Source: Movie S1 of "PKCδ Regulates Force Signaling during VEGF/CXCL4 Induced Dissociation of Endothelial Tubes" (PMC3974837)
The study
The authors let human microvascular endothelial cells form networks of cords on Matrigel, as a model of capillaries, and test what VEGF receptor and PKCδ signalling do in cords exposed to CXCL4 and VEGF.

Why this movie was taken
It is the group without inhibitor, the comparison for Movie S2, in which the PKCδ inhibitor rottlerin (500 nM) was added just before imaging. Cells are primary adult human dermal microvascular endothelial cells, with cords already formed. The caption says quiescent (low-serum) media; the main text suggests the cords were also induced to dissociate, so whether CXCL4/VEGF was present is unsure. Single panel: phase contrast (grey) merged with red fluorescence from Cell Tracker Orange (2.5 µM), a dye added to make the cells easier to see; it does not report PKCδ activity. 10× objective, 30 min per frame, 7 h in total (15 frames). Scale bar 50 µm. The arrow and its text were added by the authors.

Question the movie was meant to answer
How do the cords and the cells in them behave over 7 h without the inhibitor, as a baseline for the rottlerin-treated group?

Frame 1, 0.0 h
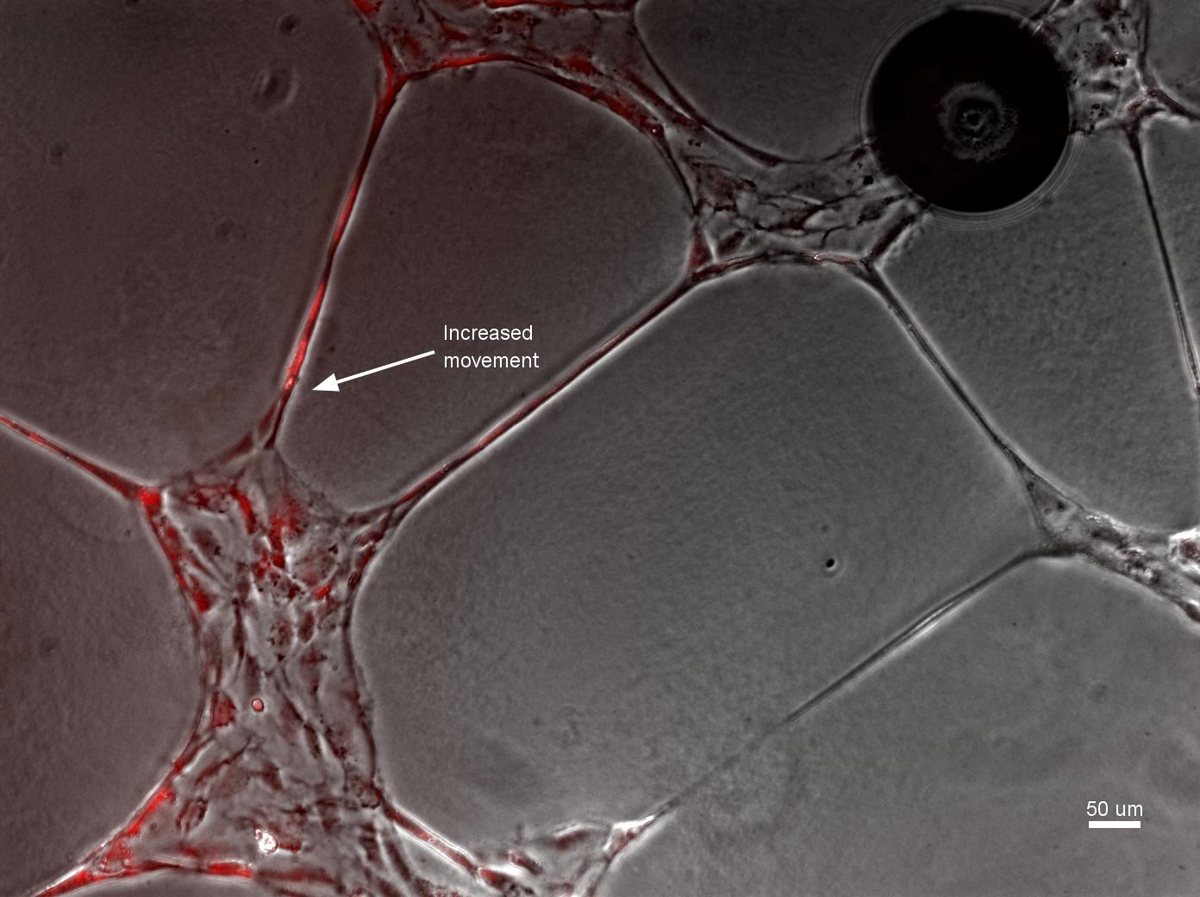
Human dermal microvascular endothelial cells have organised themselves on Matrigel, a laminin- and collagen IV-rich basement-membrane gel, into a network of cords that models a capillary bed. In such cultures, cells grip the gel through integrins, pull on it with actomyosin and hold each other through junctions such as VE-cadherin; the network lasts only while traction, adhesion and gel resistance stay balanced. VEGF generally promotes endothelial migration and survival, whereas CXCL4 is usually angiostatic. PKCδ, downstream of such signals, can influence adhesion and motility. This group keeps PKCδ uninhibited, so it shows how much cells move and whether cords hold or dissociate without rottlerin.

At the start the network is mature and connected. Many elongated cells crowd into broad junctional nodes, while straight cords, some apparently only one or two cells thick, bridge cell-free gel. Their straightness and the smoothly curved mesh edges suggest that the cords are under tension. The thinnest bridge, fading mid-span between two nodes, is probably the weakest link, though part may be out of focus. Cell Tracker marks cell bodies along the arrowed cord, but its graded brightness, matched by the background, probably reflects uneven illumination rather than cell state. Movement cannot yet be judged.

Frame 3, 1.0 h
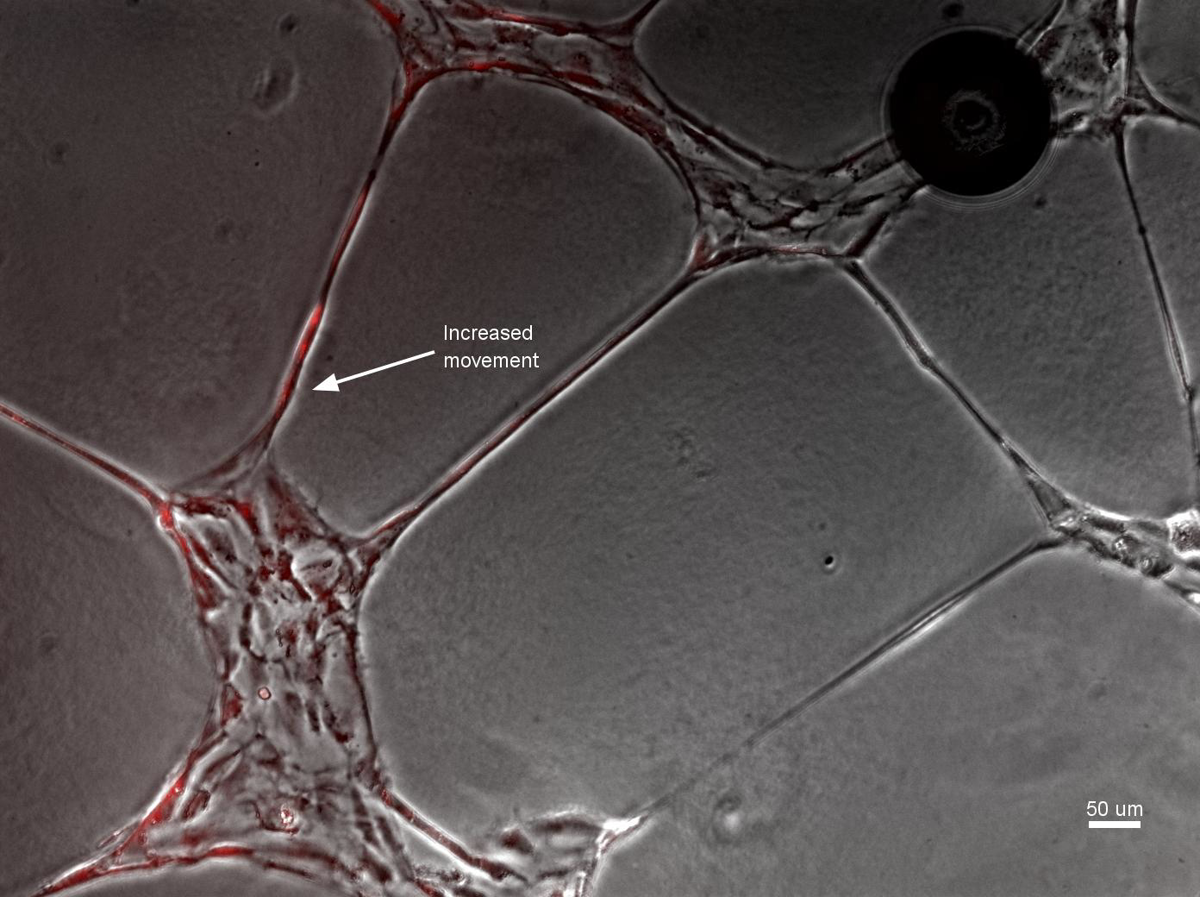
The network is remodelling under its own traction without coming apart. Its nodes shift by roughly 10 to 25 µm. Texture in the gel moves less, typically 3 to 4 µm and up to about 8 µm, and by different amounts and directions from mesh to mesh, which stage drift would not produce. The cells are therefore moving relative to the gel and probably also beginning to drag it. The large node below the arrowed cord shifts inward, and its cells change outline and rearrange while keeping contact. Probably actomyosin pulling is balanced by turnover of integrin and junctional attachments; in other cells on Matrigel, myosin II drives this kind of network contraction (PMC6834294).

The cord running down from the upper central node develops a kink and a local thickening by 1 h, although its ends have moved slightly apart. Slack is therefore unlikely; a cell body sliding along the cord or a local sideways pull would fit better. In the arrowed cord, labelled material redistributes, consistent with cells moving or changing shape within it. Cell Tracker dims broadly, but the glow of the cell-free gel falls with it, so illumination or display scaling can explain this without cell or dye loss.

The thinnest bridge still holds, so one hour of movement has not required breakage.

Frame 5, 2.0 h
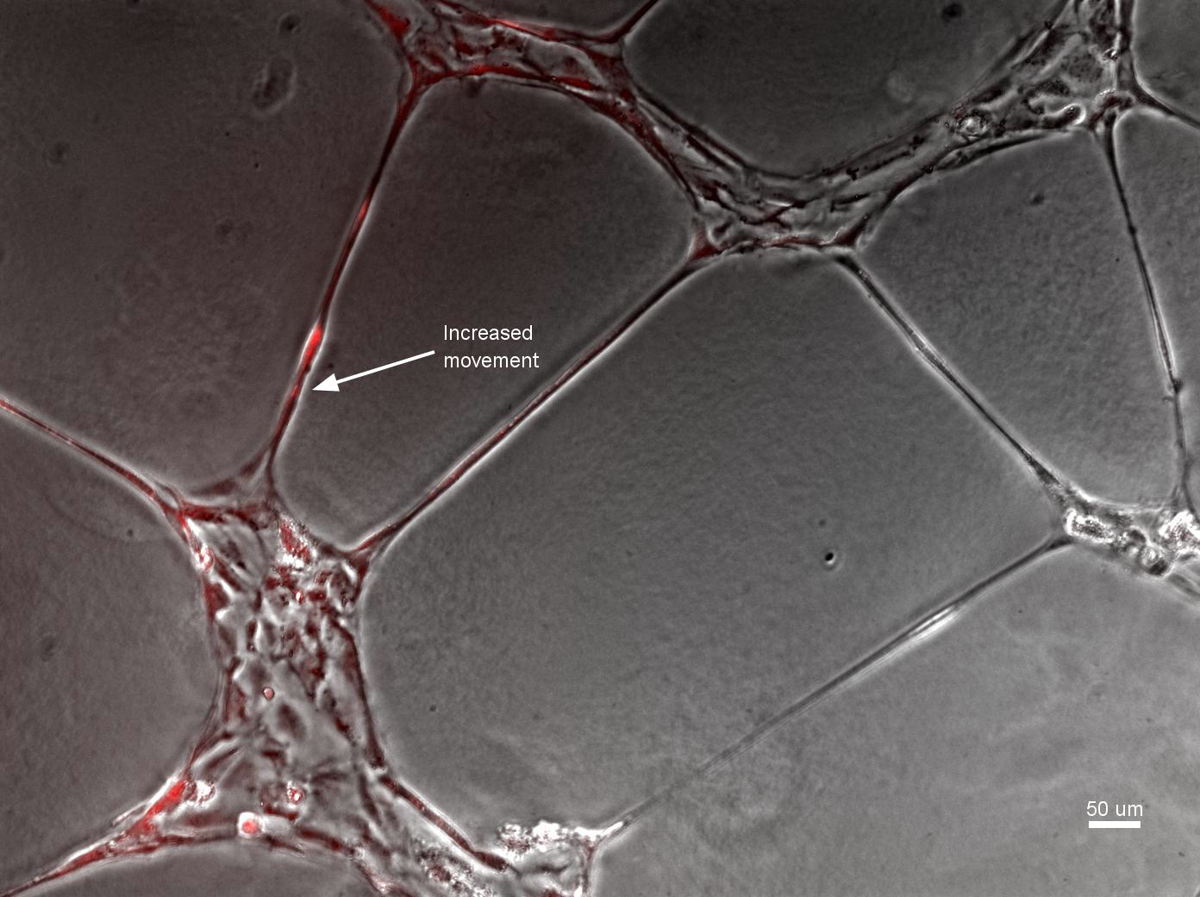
The contracting nodes are now drawing in their cells and stretching the bridges between them. The large node narrows by about 10 to 20 µm near its top, and the node at the right, where two bridges meet, retracts by a similar distance. That retraction takes up the kink, mostly after 1.5 h, as the cord's ends move further apart. This fits a tensed cord whose local deformation has been pulled out. The thinnest bridge is now about 12% longer than at the start and still holds, so junctions and gel attachments still bear the load. The gel between cords has also shifted, typically 7 µm and up to about 12 µm, unevenly between meshes, which is more direct evidence that the cells pull on their matrix.

Some cells in the large, right and lower nodes become compact, granular and phase-bright, which suggests rounding or piling up as traction outpaces their grip on the gel. Early death is possible, but no death marker is present. In the arrowed cord, a labelled segment becomes more compact and moves roughly 20 µm toward the large node over the hour, while gel beside the cord follows by only about 4 µm; a cell body is probably moving along the cord or shortening, rather than being carried by the gel. The clearing air bubble reveals an intact cord, not a new connection.

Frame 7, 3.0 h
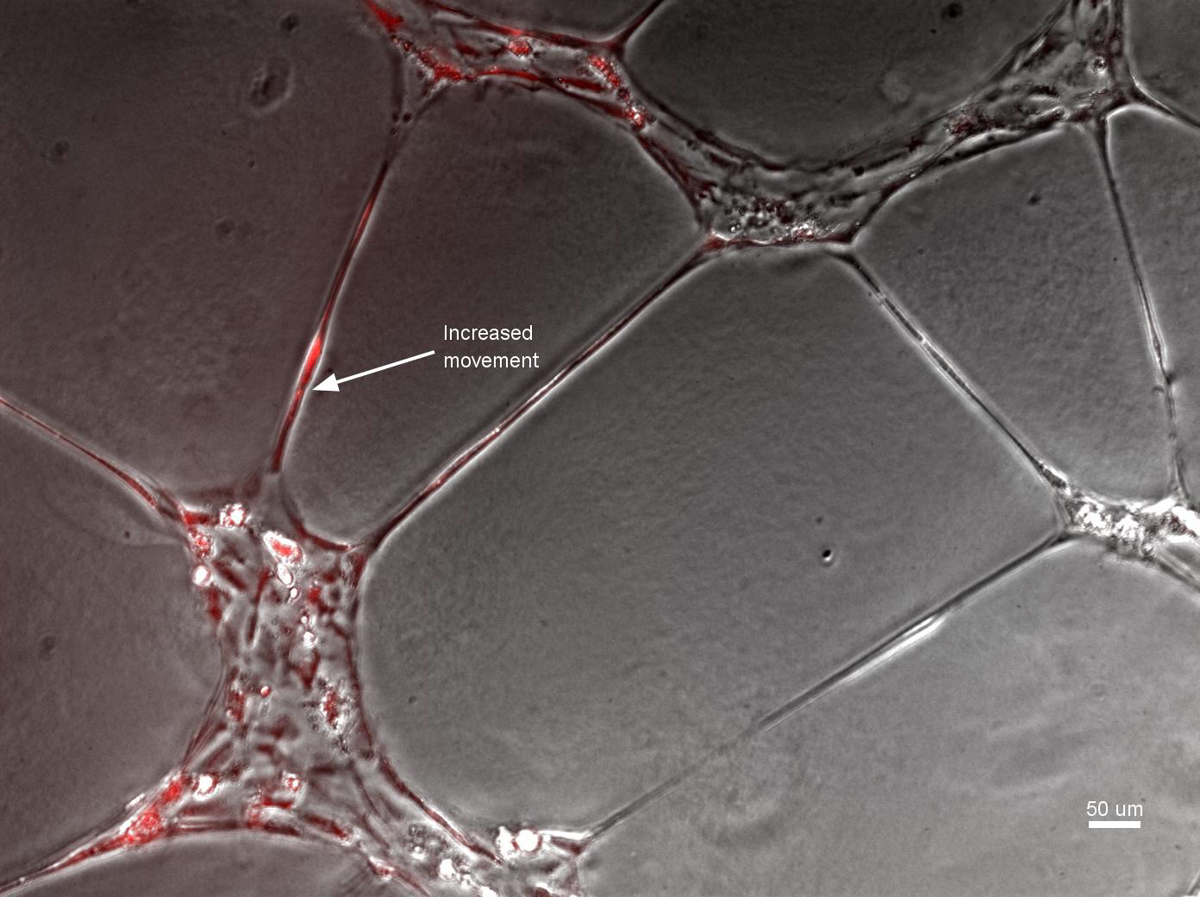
Cells are now rounding up throughout the network, and the arrowed cord is losing its broad anchorage at both ends. In the large node, one cell turns from granular and elongated at 2.5 h into a compact, phase-bright body by 3 h. Granular cells also appear in the two upper nodes. Their concentrated Cell Tracker signal probably reflects shrinking or thickening of the cell rather than more dye. Detachment, contraction or apoptosis could explain this; the granular surfaces and spread across several nodes make death more plausible than before, but don't prove it.

Mostly after 2.5 h, the arrowed cord's lower end narrows to a faint link and its upper end to thin strands, as if cells were withdrawing from their neighbours. Its brightest labelled segment moves roughly 15 µm toward the large node, suggesting movement along the cord or recoil as the upper attachment weakens.

The lower node's tip retracts roughly 35 µm, lengthening the thinnest bridge, which still holds. Tension alone therefore doesn't predict failure; the integrity of cells at the anchorages probably matters too.

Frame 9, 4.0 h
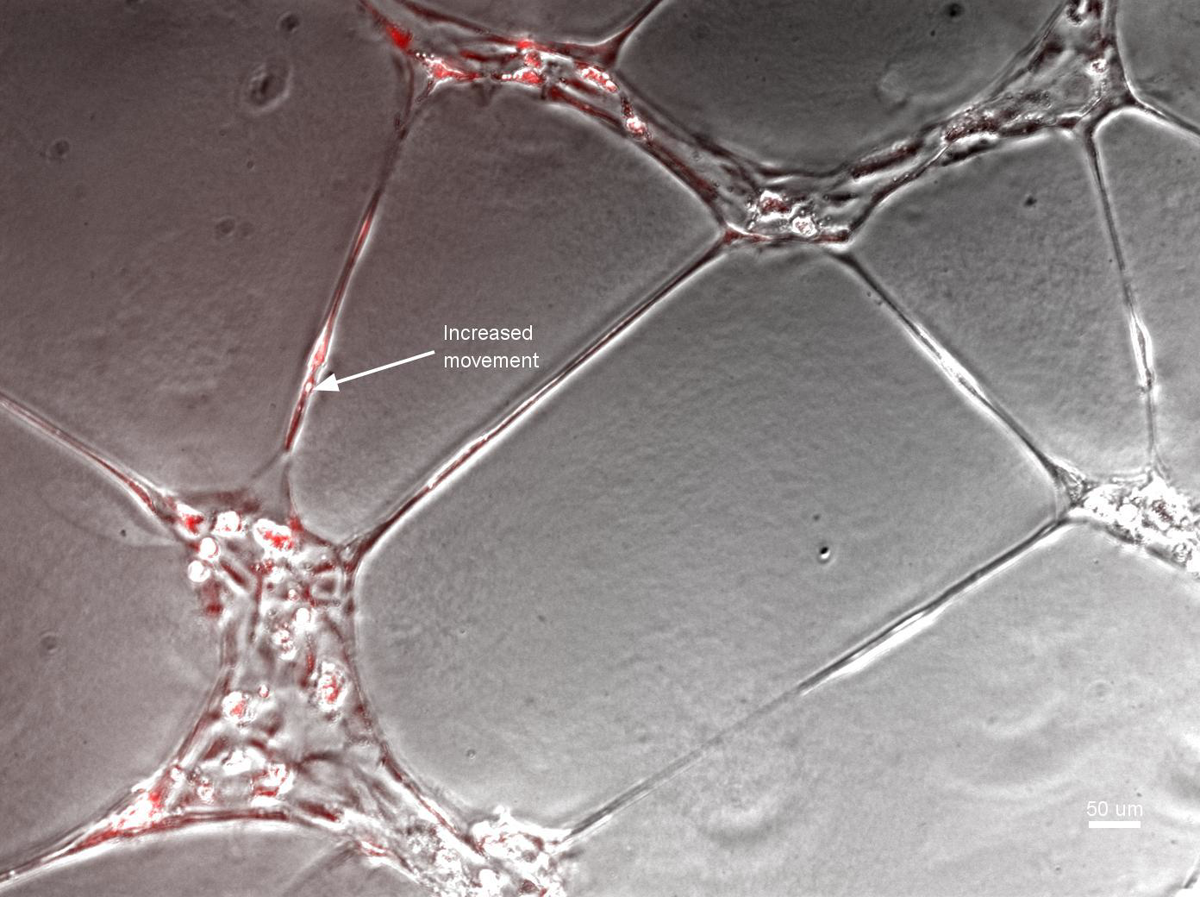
Cells are now retracting along the cords, rounding in the nodes and apparently starting to come loose, yet thin strands still keep the network connected. At 3.5 h a granular, labelled body lies over bare gel beside the arrowed cord, and it is gone by 4.0 h. It is probably a shed cell drifting past, though its origin is unseen.

On the bridge between the lower and right nodes, a trailing extension of the cell withdraws roughly 50 µm over the hour, leaving a longer fine strand, probably a retraction fibre still anchored at the lower node. The cell body does not follow it to the right node; it stays near its place while both nodes pull away, and the bridge is now about 27% longer than at the start.

In the arrowed cord, the brightest labelled part stops advancing after about 50 µm of travel toward the large node. The lower labelled end reaches furthest at 3.5 h, then pulls back by 10 to 20 µm, and the segment looks beaded at 4 h, so the cell appears to be shortening from that end. In the upper central node, granular cells become two compact, bright bodies by 3.5 h, while more cells look rounded in the large and right nodes, although the brighter 4 h image exaggerates this. Continued rounding makes death likelier, though anchorage loss alone could produce it.

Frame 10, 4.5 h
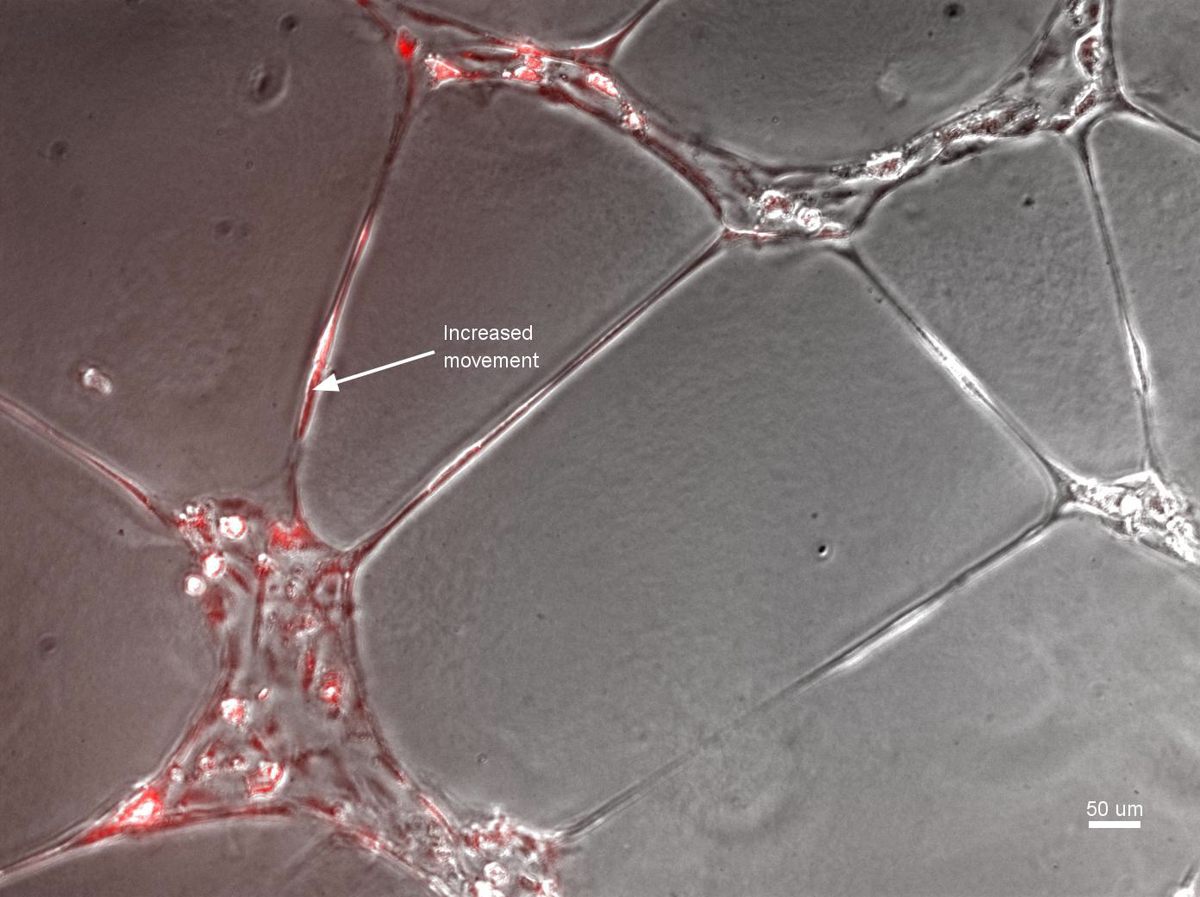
The cells show two opposite behaviours now: one cord end keeps losing its grip while a neighbouring cell begins to repair the other. In the arrowed cord, the beads smooth back into one elongated segment, but its lower labelled end withdraws a further 10 to 15 µm from the large node, so the retraction seen at 4 h continues; an unlabelled-looking link still spans the gap. At the cord's upper end, which had been reduced to thin strands, a labelled cell of the upper left node becomes compact, shifts 10 to 15 µm toward the junction and sends a process down the cord. It is probably migrating into the vacated anchorage.

On the thinnest bridge, the cell's extension stops withdrawing. The right node's corner shifts back toward it by only 5 to 10 µm, and the bridge does not shorten, so a change in tension cannot be inferred. The strand is still faint mid-span, so its continuity is uncertain.

The cell that had rounded at the foot of the arrowed cord now looks broad and dull; it may have re-spread or be lifting out of focus. Several bright bodies fade in the large node as the whole image darkens, so their dimming alone does not show loss. A second loose granular body on bare gel is better evidence of shedding, though its origin is again unseen.

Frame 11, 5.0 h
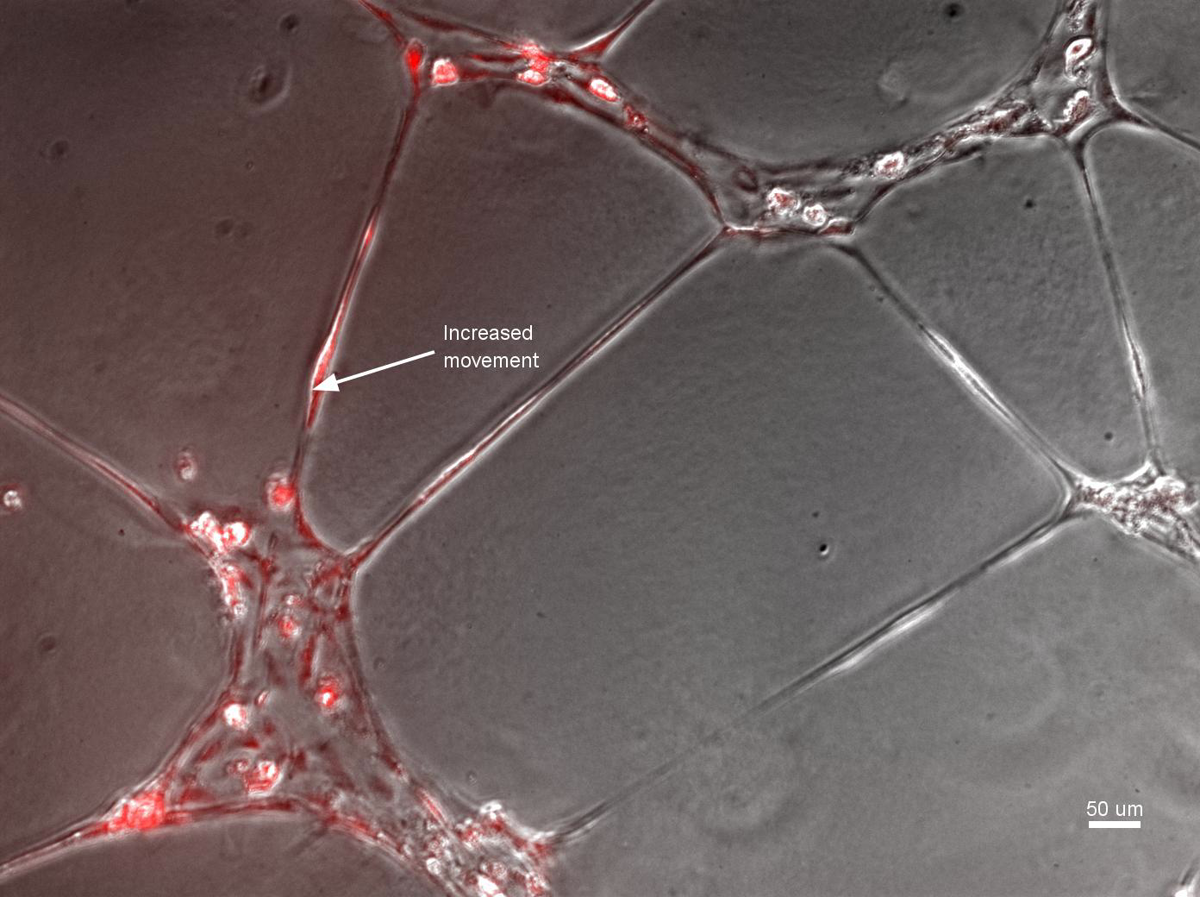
Cells now appear to be leaving the large node, yet its cords hold. The broad, labelled cell at the foot of the arrowed cord disappears, and a round, labelled body appears about 40 µm away beside the cord. It is probably the same cell, rounded and lifted off, since its blurred outline suggests it lies above the focal plane. The cord now joins the node's upper corner through a thicker, labelled strand, so neighbouring cells seem to carry its load; its main segment stays elongated while its lower end withdraws another 10 µm or so.

At the cord's upper end, the labelled cell moves another 10 to 15 µm into the junction and its process runs down the cord, so this anchorage is being rebuilt as the other weakens.

Along the large node's left edge, a spread cell turns granular and compact, and bright bodies regroup or vanish. The loose body seen at 4.5 h is gone and two lie elsewhere on the gel, supporting shedding and drift. Further rounding in the upper nodes fits detachment or death.

The right node's corner retracts roughly 10 µm again, so its small shift toward the thinnest bridge at 4.5 h was a brief fluctuation.

